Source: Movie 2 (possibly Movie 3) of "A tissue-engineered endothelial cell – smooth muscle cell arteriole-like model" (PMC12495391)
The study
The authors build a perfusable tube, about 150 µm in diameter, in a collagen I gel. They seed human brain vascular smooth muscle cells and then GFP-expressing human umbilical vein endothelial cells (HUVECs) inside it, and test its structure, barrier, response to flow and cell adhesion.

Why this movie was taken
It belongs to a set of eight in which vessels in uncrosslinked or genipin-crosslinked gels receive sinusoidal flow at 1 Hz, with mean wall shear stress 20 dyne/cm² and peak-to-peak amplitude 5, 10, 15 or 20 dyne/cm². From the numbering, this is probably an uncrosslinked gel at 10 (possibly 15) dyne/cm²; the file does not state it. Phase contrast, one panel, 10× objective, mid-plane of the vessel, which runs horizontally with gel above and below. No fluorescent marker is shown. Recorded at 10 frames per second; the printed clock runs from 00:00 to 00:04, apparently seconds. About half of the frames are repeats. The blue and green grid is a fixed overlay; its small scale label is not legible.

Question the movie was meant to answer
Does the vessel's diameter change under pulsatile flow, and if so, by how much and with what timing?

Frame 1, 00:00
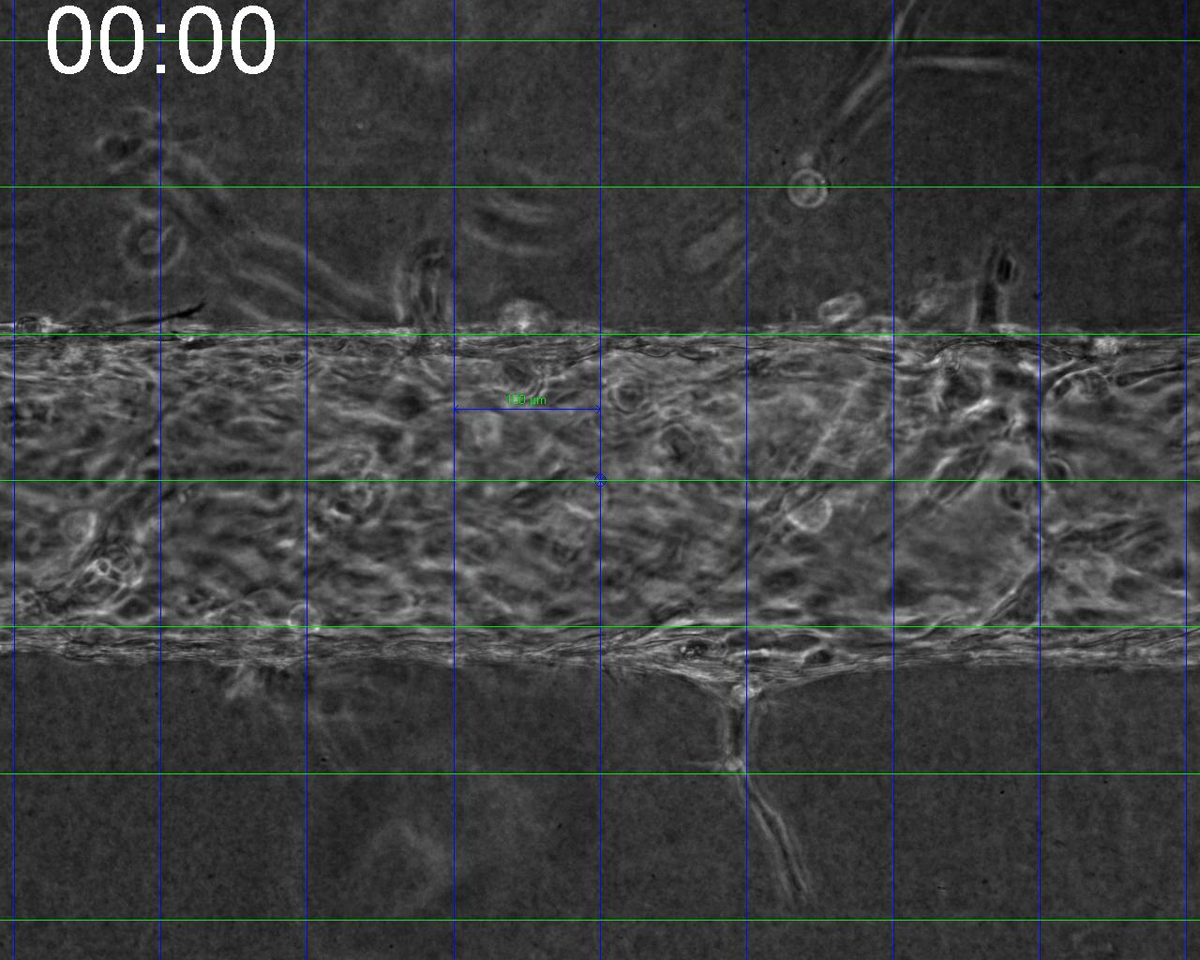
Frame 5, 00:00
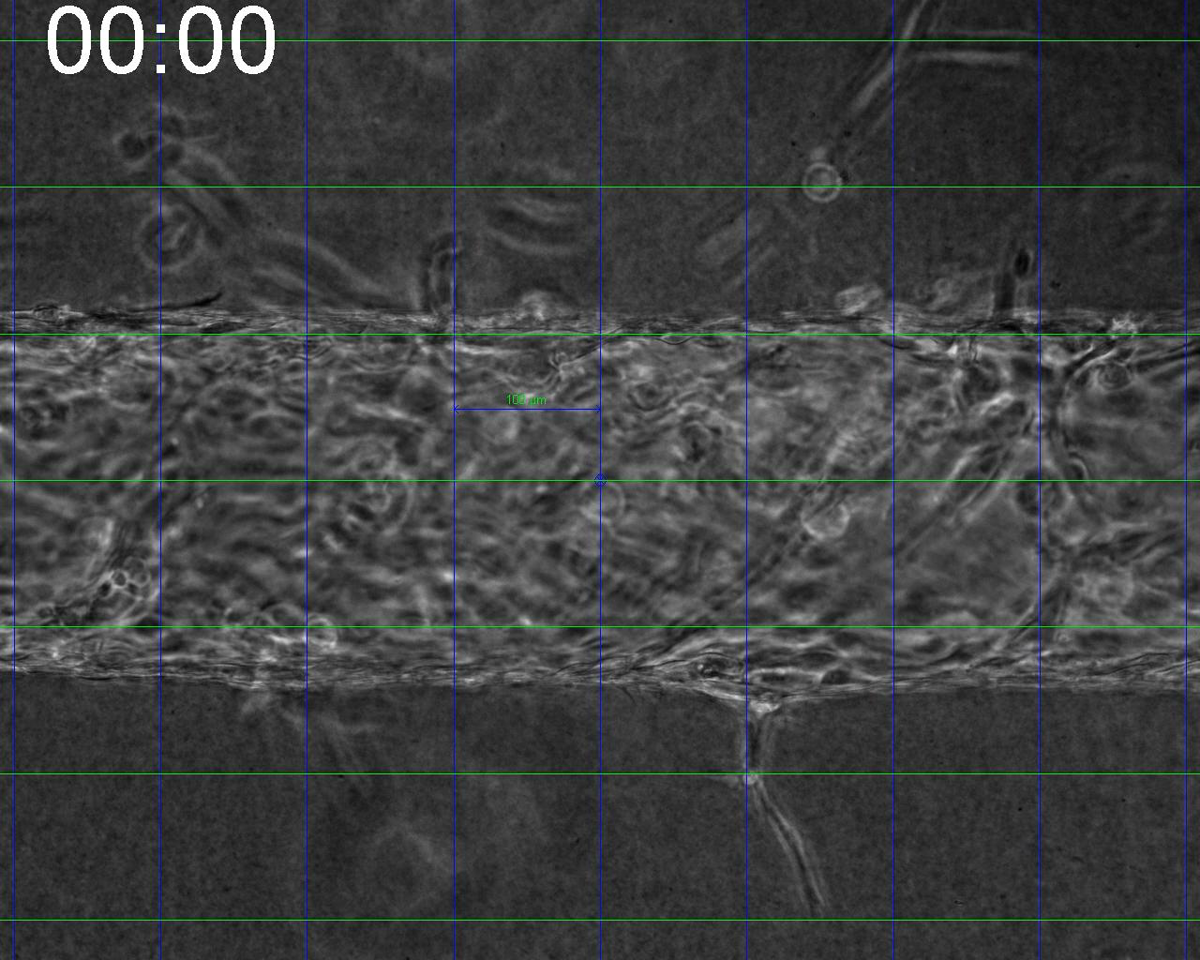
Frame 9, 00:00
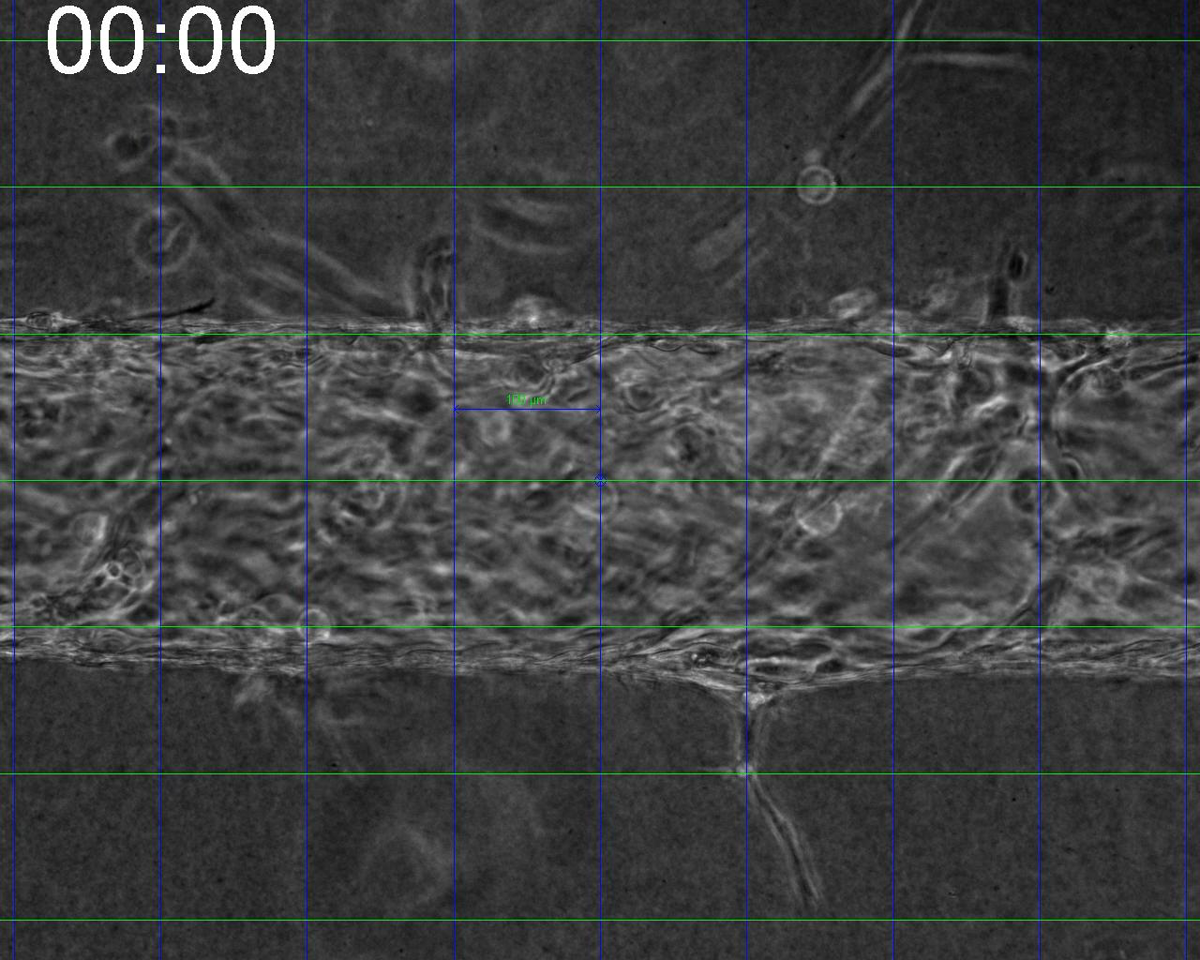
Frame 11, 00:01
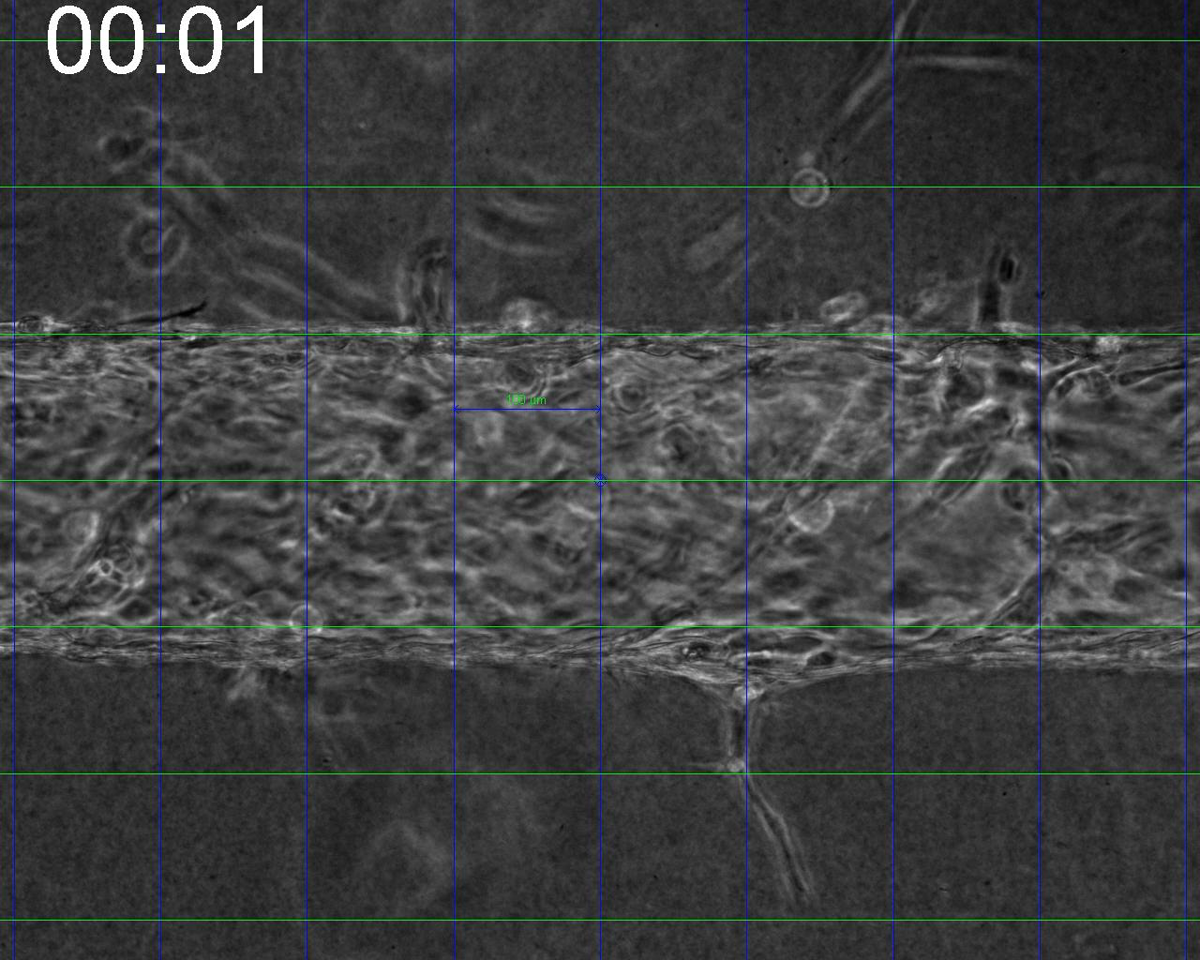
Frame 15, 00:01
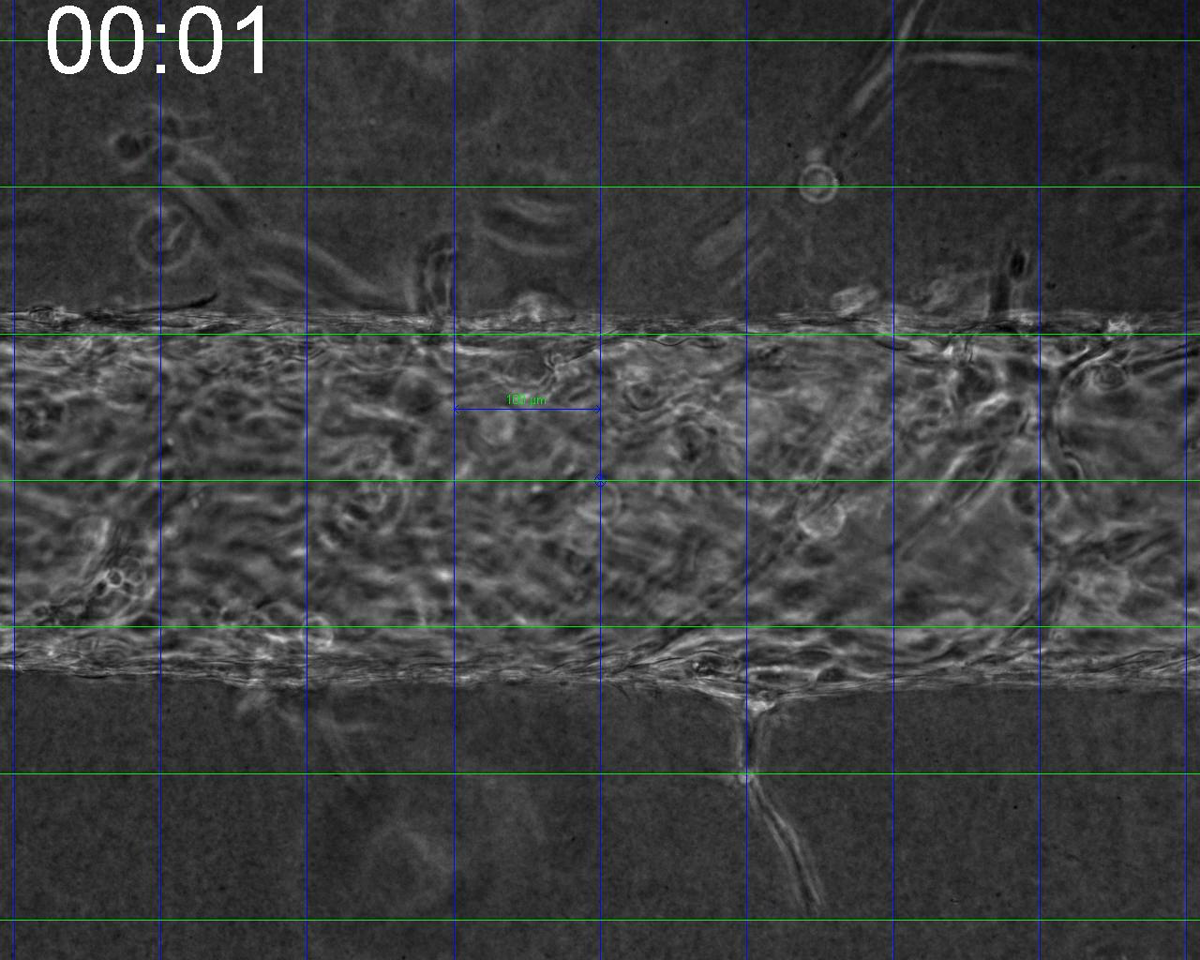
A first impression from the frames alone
Distension is large and lopsided in time: fast filling, slow recoil under a nominally sinusoidal drive. Frames: the tube widens by about 13-16% on each beat. Widening is concentrated in roughly 0.3-0.4 s (frames 3-6, 13-17, 24-27, 34-37), and narrowing takes most of the rest of the second. Knowledge: a linear elastic tube under a sinusoidal pressure would trace a symmetric curve, and in vivo arterioles usually pulsate less than this. Inference: the skew could come from the pump waveform, from a pressure-diameter curve that differs between loading and unloading, or from fluid leaving and re-entering the porous collagen. The last would make the gel a mechanical rectifier. At fixed flow, widening of this size would also lower wall shear by about a third, so cells may receive a stretch-shear combination quite unlike the nominal sine.

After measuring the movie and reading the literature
Soft-gel vessel widens fast, recoils slowly
In one lab-grown vessel in soft collagen, driven by a nominally smooth pulse each second, the width grows by about 13% in 0.36 s and takes about 0.64 s to recoil; the lopsidedness grows with pulse size, and its cause, gel or pump, is untested.

What cannot be settled comes first. No pressure or flow trace exists for these movies, and all four soft-gel recordings show one vessel, so the cause of the lopsided beat is inferred and the finding applies to one vessel.

The observation itself is real. In this movie both walls part by 41 px, about 13% trough to peak, in 0.36 of the cycle and return in 0.64. All measured beats and all eight wall positions agree. No frame is duplicated, and a true sine with the same sampling and noise never comes close.

The same vessel at other amplitudes says more. Skew is clear in 3 of 4 soft-gel recordings and marginal at the smallest amplitude, rising in order from 0.05 to 0.25. Widening speed nearly triples while narrowing speed levels off. The narrowest width is fixed within about 1% in 4 of 4, so larger pulses also raise the mean diameter. At a given width, the vessel narrows at nearly the same speed for amplitudes 10, 15 and 20. Filling therefore looks driven and recoil looks passive.

Some results went against simpler versions of this. A fixed cap on recoil speed fits best of four models but misses the small skew at amplitude 5, gets the peak shape wrong, and the falling limb shows no plateau. Amplitude 5 departs from the shared recoil curve, and beat-to-beat variation gave no consistent answer. The crosslinked vessel at the top amplitude has as little skew as the soft one at the lowest. It also probably received about one third of the flow, since flow was set from diameter. So stiffness, strain and flow are confounded, and a pump that falls to the same floor each beat remains possible.

The first reader's leak-and-refill gel is weakened: a marker about 90 µm above the wall moves nearly in step, with about the amplitude expected of an incompressible solid. At amplitude 5 it carried less second harmonic than the wall, and the lower marker moved more than expected, so the idea is not excluded.

The source paper plots these curves in Fig. 4C, where the steep rise, slow fall and fixed trough can be read. Its text discusses amplitude alone, as half-amplitudes. The graphical abstract adds nothing on soft gel. Among other papers opened, collagen hysteresis in PMC12973349 is the nearest mechanism. What is left as new is modest: an unremarked, amplitude-dependent distortion in published data, in one vessel, awaiting a pressure trace.

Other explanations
A. Pump/flow-controller waveform, skewed or floored at larger flow (about 30% as sole cause; may also supply the common floor). For: pinned trough; shared recoil curve; clipped-drive model second best; axial wall motion carries the same skew (0.036, 0.125, 0.185, 0.244). Against: small skew in the crosslinked vessel at nominal 20. But flow was recalculated for that vessel's diameter, so by d-cubed scaling (137 against 205 µm) it got about one third of the flow. Not excluded.
B. Hysteretic collagen (about 25%, overlapping with the best description). For: PMC12973349 reports pronounced hysteresis in cyclic loading. Against: that paper also finds mainly elastic behaviour at small strain; no pressure-diameter loop here.
C. Memoryless strain-stiffening alone: rejected if pressure is a sine, because a static curve cannot tilt a waveform in time (inference).
D. Pore fluid leaving and re-entering, gel as rectifier (about 10%). Against: a marker about 90 µm outside the upper wall moves 0.58-0.62 of wall motion, near 1/r (about 0.57), lags only 0.018-0.026 s, and at amplitudes 10-20 carries the wall's harmonic (0.11/0.12, 0.19/0.20, 0.24/0.23). Against this test: at amplitude 5 the marker has less harmonic than the wall (0.02 against 0.06); the lower marker moves 0.72-0.82; focus is uncertain.
E. Sampling or duplicate frames: rejected.
F. Active smooth-muscle contraction: under 3%; motion locked to the drive, no contractility test in the paper.

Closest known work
Nearest opened: PMC12495391 (source): same vessel, same curves plotted, amplitude only. Left as new: naming and measuring the skew, its growth with amplitude, the pinned trough and the shared recoil curve, in one vessel.
PMC12973349 (passages opened): pronounced hysteresis of collagen gels in cyclic loading; slow bulk tests, no vessel.
PMC8019357 (passages opened): fibrin microvessel stretched at 0.2 Hz by a membrane with a triangular drive; passages read do not analyse recoil.
PMC8119468 (passages opened): deformable nozzle/diffuser channel rectifies flow by direction, not by timing of filling and recoil.
PMC6824577 (abstract only): effect of wall viscoelasticity and nonlinearity when displacement stands in for pressure in arteries.
PMC10673418 (abstract only): compliance of PDMS chips lengthens flow response.
Ten title/abstract searches found no report of this skew in a gel-embedded vessel; full texts were not searched.

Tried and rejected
Duplicate frames: none. Full-resolution tracking gave no output; rerun at half resolution. Upper edge by threshold failed at peak width; only its lower edge is used. Pure-sine sampling null: rejected. Linear and two-time-constant models: rejected. Constant recoil cap: best of four models, but not supported in detail. Beat-wise peak height against fall rate: inconclusive. Injected sawtooth in crosslinked footage: index 0.249 recovered as 0.250, so a soft-gel-sized skew would have been seen there. Earlier wording that crosslinking abolishes the skew: withdrawn, because movie 8 equals movie 1. Axial against radial phase differs between vessels (0.03-0.05 cycle soft, 0.21-0.23 crosslinked): unexplained. 'Shear falls by a third at fixed flow' is sound arithmetic, but flow is not fixed and shear was not measured.

